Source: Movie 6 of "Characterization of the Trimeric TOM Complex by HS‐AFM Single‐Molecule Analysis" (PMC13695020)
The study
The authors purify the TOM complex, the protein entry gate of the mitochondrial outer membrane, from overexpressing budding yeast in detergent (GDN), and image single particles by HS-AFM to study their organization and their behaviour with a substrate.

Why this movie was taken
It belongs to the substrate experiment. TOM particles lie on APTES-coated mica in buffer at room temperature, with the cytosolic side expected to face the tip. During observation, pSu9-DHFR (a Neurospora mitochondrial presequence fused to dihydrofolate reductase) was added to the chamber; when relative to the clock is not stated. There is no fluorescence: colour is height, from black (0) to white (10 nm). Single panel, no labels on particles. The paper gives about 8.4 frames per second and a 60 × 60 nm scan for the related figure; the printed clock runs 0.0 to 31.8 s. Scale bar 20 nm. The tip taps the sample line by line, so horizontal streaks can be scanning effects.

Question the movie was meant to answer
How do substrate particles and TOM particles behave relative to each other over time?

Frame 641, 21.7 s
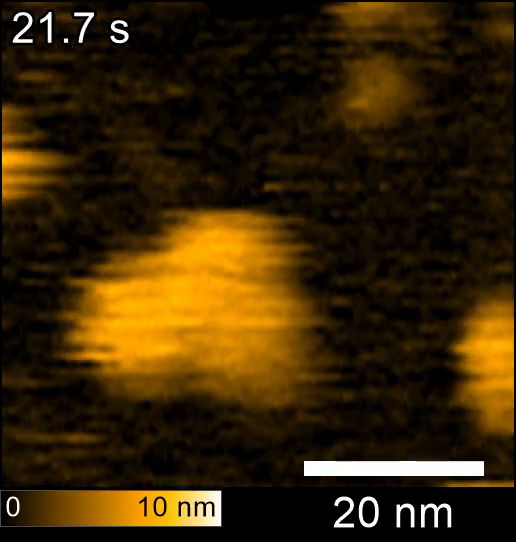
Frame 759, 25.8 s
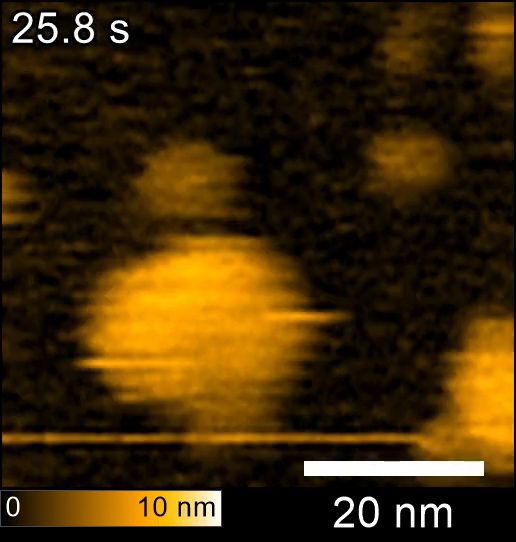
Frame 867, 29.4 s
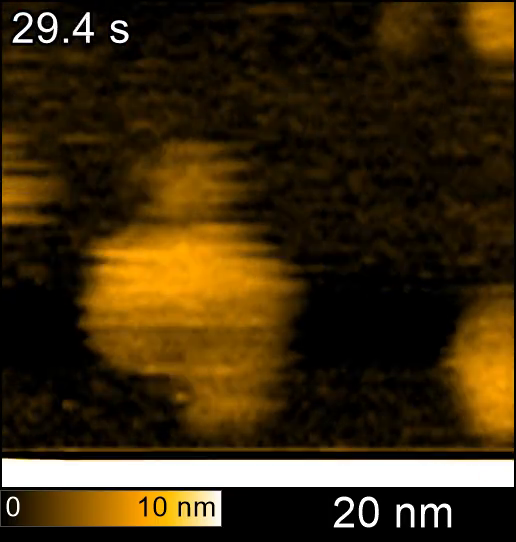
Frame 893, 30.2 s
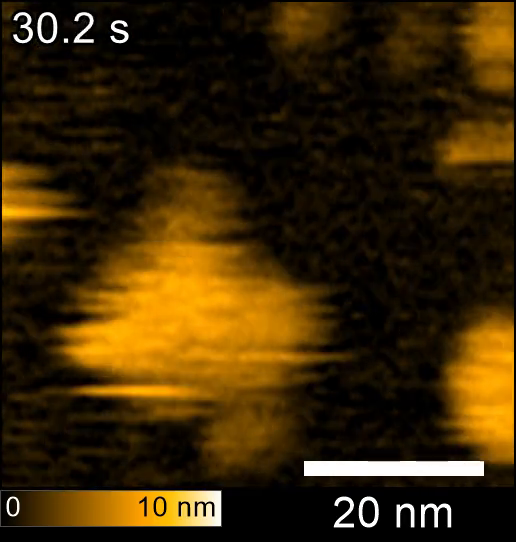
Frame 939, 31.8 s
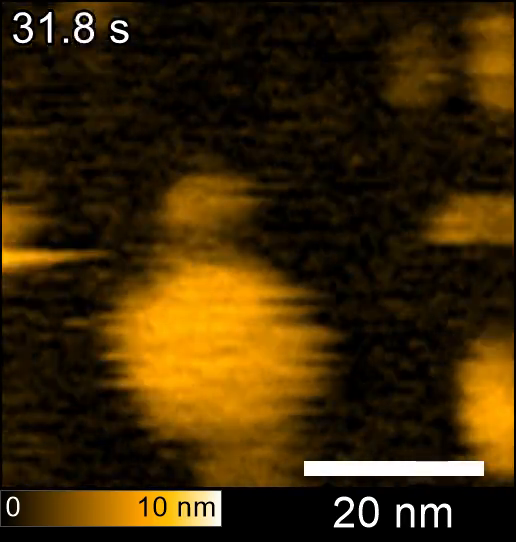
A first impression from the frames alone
One small particle appears confined near TOM's upper rim for about 6 s, across repeated partings and rejoinings. Seen: from 25.4 s to 31.8 s a similar low particle lies above TOM in every sampled scan, roughly 13-18 nm from TOM's centre by eye. Contact opens and closes several times (apart at 25.8 s, joined at 27.2 s, gap at 27.6 s, joined 27.7-31.0 s, gap at 31.1 s, met again at 31.5 s). If it is one particle, its stay near TOM exceeds the longest unbroken contact. A reference particle on bare mica holds its place from 25.8 s but is gone by about 29.0 s, while this one remains. Inference: a flexible presequence tether too thin to resolve could allow the folded DHFR to swing in and out without leaving. A mica-adhered particle beside a rocking TOM would look similar.

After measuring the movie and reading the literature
Small particle lingers beside TOM, tether unproven
In one movie, one small particle stays next to a mitochondrial import complex for over six seconds, touching and parting several times, but its movement does not measurably follow the complex, so neither a tether nor even its identity as substrate is shown.

TOM is the mitochondrial entry gate, and pSu9-DHFR is a presequence fused to a folded passenger. The first reader saw one small particle near TOM's upper rim for six seconds, touching and parting, and suggested an unseen presequence tether. The decisive control, DHFR without a presequence, is not among the movies, so that test was not run. The co-motion test that could be run came out against the tether, though it is weak.

What is seen: one particle, at one TOM, in one movie, is present in 54 of 54 scans from 25.4 to 31.8 s. It is 3.5 nm high and 10.6-18.1 nm from TOM's centre. By a half-height rule it is joined in 34 scans, in five bouts (six or eight with other thresholds). The longest bout, 2.7 s, includes seven artefact scans; its clean stretch is about 1.5 s. Its track is the longest of 106; the linker fragments particles, and two crowd the rim before 25.4 s.

What is untested or unsupported: the cause. Over 47 clean scans its position does not measurably follow TOM, the co-motion slopes are 0.23 and 0.09 with intervals that include zero, and overall it is no tighter about TOM than about a fixed mica spot. A bare-mica particle moved as slowly, 8.7 against 11.5 nm/s, and contact did not slow ours significantly (p=0.11).

What speaks for a hold by TOM: it moves about 2 nm yet does not leave; its whole-track spread is smaller than a free walk predicts (P 0.02-0.035), though not in shorter windows. After frame 897 it does move with TOM vertically (rho 0.61-0.65, n=13), a post-hoc subset with a shared drift error. TOM barely moved, so a slack tether remains possible, about one in ten.

Identity is open too. Movie 1, of TOM alone, shows low particles of similar height at TOM's rim.

The most economical account, inferred, is a particle weakly held on mica beside a jittering TOM. The paper already states that single substrate particles repeatedly associate and dissociate, and warns about mica. I could not view its figures. Re-binding at one translocon by AFM is known for SecA and SecYEG. What is left is one unusually long stay, n=1.

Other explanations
1. Flexible presequence tether: about 12%. For: repeated contact, longest stay, levelled-off MSD, and the post-hoc co-motion after frame 897 (n=13). Against: no co-motion over all 47 clean scans, not tighter in the TOM frame overall, no visible link. TOM moved only 1.0-1.3 nm SD, so a slack tether is weakly tested.
2. Weak direct rebinding at TOM's rim without a tether: about 15%. For: 5-8 bouts; slower in contact, as the paper reports. Against: that slowing is not significant here (p=0.11).
3. Several particles replacing each other: about 6% after frame 751. One particle in every scan, largest jumps about 3-4 nm; but a swap within 0.12 s cannot be seen, and two were present before 25.4 s.
4. Pure scan artefact: about 2%. V spans many lines; only 7 of 54 scans are artefact scans.
Separate question, identity, cutting across all of these: a loosened TOM piece, Tom20 or detergent-protein particle rather than pSu9-DHFR, about 20-25%. For: Movie 1 (TOM alone) has 21 rim detections in its first 15 s, heights 3.1-4.9 nm, some of them TOM lobes; 7 sampled frames show them by eye. Against: Movie 6 seems richer in them, not compared by rate.

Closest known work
Nearest: PMC13695020 (source; opened): same movie, repeated association and release of single particles, mica caveat. Left as new: only the description of one unusually long stay and a negative co-motion test.
PMC4521160 (opened, passages): AFM of SecA binding, leaving and re-binding one SecYEG over >1800 s. Same: repeated association at one translocon. Differs: protein, lipid bilayer on glass, minutes, no satellite beside it.
PMC12305020 (opened, passages): cryo-EM of TOM with bound presequence at Tom20 and in Tom40 pores; no dynamics of a folded passenger.
PMC10450662, PMC11273160, PMC9820662 (search openings only, not opened): context.
Six searches found no report of a tethered folded passenger swinging at TOM.

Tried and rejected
Early height conversions failed because text and border pixels of the colour bar entered the look-up table; numbers come from the corrected one (a check on). V's centre is pushed upward when TOM overlaps it, so the tests were repeated on its free upper edge. The co-motion after frame 897 was set aside as post hoc. Free-walk confinement held only for the full track; in 26-scan windows it did not, and controls R and S gave P 0.92 and 0.66. Movie 5 has only 42 scans; its 3.0 s object may be a TOM lobe. Movie 1 automatic detections include TOM lobes; I rely on frames 51, 61, 71, 131, 171, 351 and 431 seen by eye. Movies 2 and 3 were not tracked.

